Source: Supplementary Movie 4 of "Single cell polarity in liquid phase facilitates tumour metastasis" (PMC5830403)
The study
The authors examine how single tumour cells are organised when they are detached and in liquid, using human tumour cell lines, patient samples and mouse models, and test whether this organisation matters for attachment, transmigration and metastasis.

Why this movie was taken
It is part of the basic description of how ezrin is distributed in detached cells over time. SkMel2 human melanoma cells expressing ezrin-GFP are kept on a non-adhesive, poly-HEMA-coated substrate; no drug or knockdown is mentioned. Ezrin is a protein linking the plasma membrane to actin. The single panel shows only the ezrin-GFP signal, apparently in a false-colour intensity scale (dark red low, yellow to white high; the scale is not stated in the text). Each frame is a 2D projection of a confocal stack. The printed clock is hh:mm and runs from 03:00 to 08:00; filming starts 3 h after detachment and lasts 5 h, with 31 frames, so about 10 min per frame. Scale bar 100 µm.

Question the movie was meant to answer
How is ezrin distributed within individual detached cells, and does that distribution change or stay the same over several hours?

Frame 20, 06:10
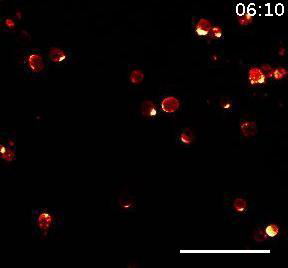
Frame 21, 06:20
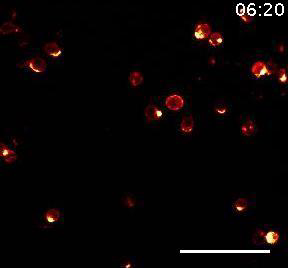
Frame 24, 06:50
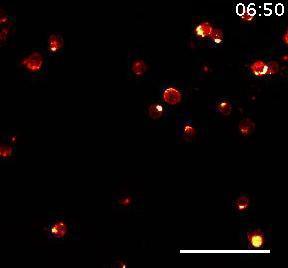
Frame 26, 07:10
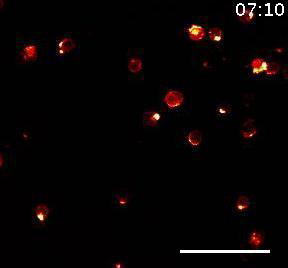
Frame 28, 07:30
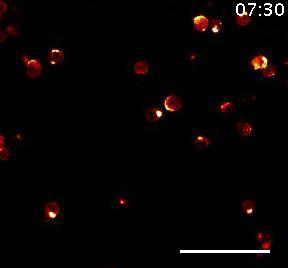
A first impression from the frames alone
A non-adherent cell shifts relative to its neighbours, with its ezrin pole often at the trailing side. Seen: relative to the upper central cell, this cell moves by roughly one cell diameter between 06:00 and 06:10, about when its crescent sharpens, and keeps shifting afterwards. In several steps, for example 06:10-06:20, 07:10-07:20 and 07:20-07:30, the ezrin-rich side lies roughly opposite the displacement; others are mixed (06:40-06:50, 07:50-08:00). At 06:20 it is also teardrop-shaped with spots at its narrow end. Known: ezrin and other ERM proteins mark the uropod of amoeboid leukocytes and some tumour cells. Inference: the pole may act as a rear, or rolling and convection may produce the relation by chance. Displacements were judged by eye.

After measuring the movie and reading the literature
One floating melanoma cell moves ezrin pole last
In a film of detached melanoma cells, one cell started taking larger steps as its bright ezrin cap sharpened, and in 12 of 12 later steps it moved away from the cap, but no other cell measured did this, so it is a single-cell case whose cause is untested.

First the limits. This is one cell. Of 13 late track segments, from about 11 cells, it alone trails its pole in every step, and the daughter cells in Movie 9 do not show it. What drives it is untested: beads, brightfield, faster frames and myosin inhibition are missing.

The finding concerns a dim, rounded melanoma cell below the central pair in a film of detached SkMel2 cells on a non-adhesive coating. The reader saw it shift by about a cell diameter as its ezrin crescent sharpened, with the crescent often behind.

The observation holds. I fitted the body with intensities clipped so that the cap could not dominate, and removed the median motion of the cells. Up to 06:00 the cell moves 3.8 µm per frame with no relation to its pole (mean cosine -0.03). From then it moves 10.1 µm per frame and the cosine is -0.86, trailing in 12 of 12 steps, while the cap is persistently bright. Steps the reader called mixed also trail. The relation appears with the pole at either end of a step, vanishes one frame away, and survives several thresholds or tracking the cap itself.

The cell's own images, moved at random, return about zero; imposed trailing motion returns -0.78. Pairing its steps with other cells' poles never goes below -0.47, and no null reaches -0.86. Chance and simple bias are therefore unlikely.

Several results count against a causal cap. Other cells show almost no relation (-0.07 +/- 0.04), strong poles included (-0.15 +/- 0.07). Before 06:00 this cell already had an offset pole, with only a weak tendency (-0.21, 8 of 12). Step size lies within the estimated diffusive range, so only direction argues for activity. The cell's net shift is just 13 µm.

My preferred reading, a little under even odds, is weak self-propulsion with the pole as a contractile rear. The paper shows phosphorylated myosin light chain at the pole (Fig. 8f). The nearest paper opened has ezrin at the rear of confined stable-bleb cells, and unattached cells can swim. A sticky cap dragged behind, or a dim neighbour or bleb, remains possible.

The source paper defines the pole in non-migrating cells, separates it from a uropod by centrosome position, and uses this film only for pole persistence. I found no motion measurement in the text passages, Figs 1, 2 and 8 or Supp. Fig. 1. What is new is one measured cell of a known kind in an unexpected setting.

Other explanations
(1) Cap dragged as a sticky or high-drag anchor while local flow or a passing object moves the body, 25%. For: the pole is folded membrane (Fig. 1) and the paper proposes it makes first attachment. Against: the two nearest neighbours have median late steps of only 2.7 and 3.9 µm, and this cell's direction keeps changing. Not excluded.
(2) An unlabelled or very dim cell or bleb opposite the cap pulls the cell or shifts its outline, 15%. For: ezrin-GFP only; cells aggregate after 4 h (Supp. Fig. 1d). Against: tracking the cap itself gives the same sign, so outline change alone is not enough. Not excluded.
(3) Diffusion plus chance in a cell picked by eye, 7%. For: diffusive step size. Against: nulls with and without persistence never reach -0.86.
(4) Segmentation bias, rolling, or pivoting about the cap, 5%. Against: using start and end poles symmetrically cancels a linear bias and the estimator test gives about 0; rolling should give opposite signs at start and end, but both trail.
(5) Bulk convection or stage drift, 3%. Against: small measured drift.

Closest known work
Nearest opened: PMC4328143 (Ruprecht 2015, passages). Stable-bleb zebrafish progenitors accumulate ezrin, integrin and N-cadherin at the rear, polarise in suspension, fail to migrate on 2D adhesive substrates and migrate when confined. Same: ezrin at the rear of a rounded cell. Differs: embryonic cells, LPA, confinement. Left as new: one melanoma cell, unconfined on poly-HEMA, with step direction measured against the pole.
PMC5830403 (source, passages): same cells and pole, called non-migrating; no motion measured.
PMC12148041 (Andrieu 2025, passages): fly fat body cells swim by random walk at about 2-3 µm/min with actomyosin waves to the rear; summarises swimming of Dictyostelium, neutrophils, T cells and RhoA-activated macrophages. Same: unattached winding motion. Differs: cell type, no persistent ezrin cap in what I read.
PMC9614430 (review, passages): swimming models; no ezrin found.
PMC13286362 (review, passages): ERM in blebbing cancer cells; no swimming passage found.
PMC13364714, PMC3619129, PMC3770602: search abstracts only, not opened (confined melanoma leader blebs; ERM at T-cell uropods; swimming Dictyostelium).
Lorentzen 2011 J Cell Sci (ezrin-rich uropod-like structure in amoeboid blebbing cells) is recalled, not found by search: a lead only.

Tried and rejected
A general rule for capped cells: rejected. Pooled others cos -0.07 +/- 0.04; fast steps -0.07 +/- 0.08; strong poles -0.15 +/- 0.07. Late trailing counts in other cells run from 5 of 12 to 9 of 12, the upper-left cell being nearest (-0.39, 8 of 12); the other fast cell, lower left, gives -0.20, 9 of 12. Movie 9 daughters negative. Field drift, cap bias, rolling and pivoting tested or argued against. Chance with persistence kept: rejected. Reader's mixed steps not reproduced. A simple rule that an offset pole suffices within this cell: rejected, early steps -0.21.

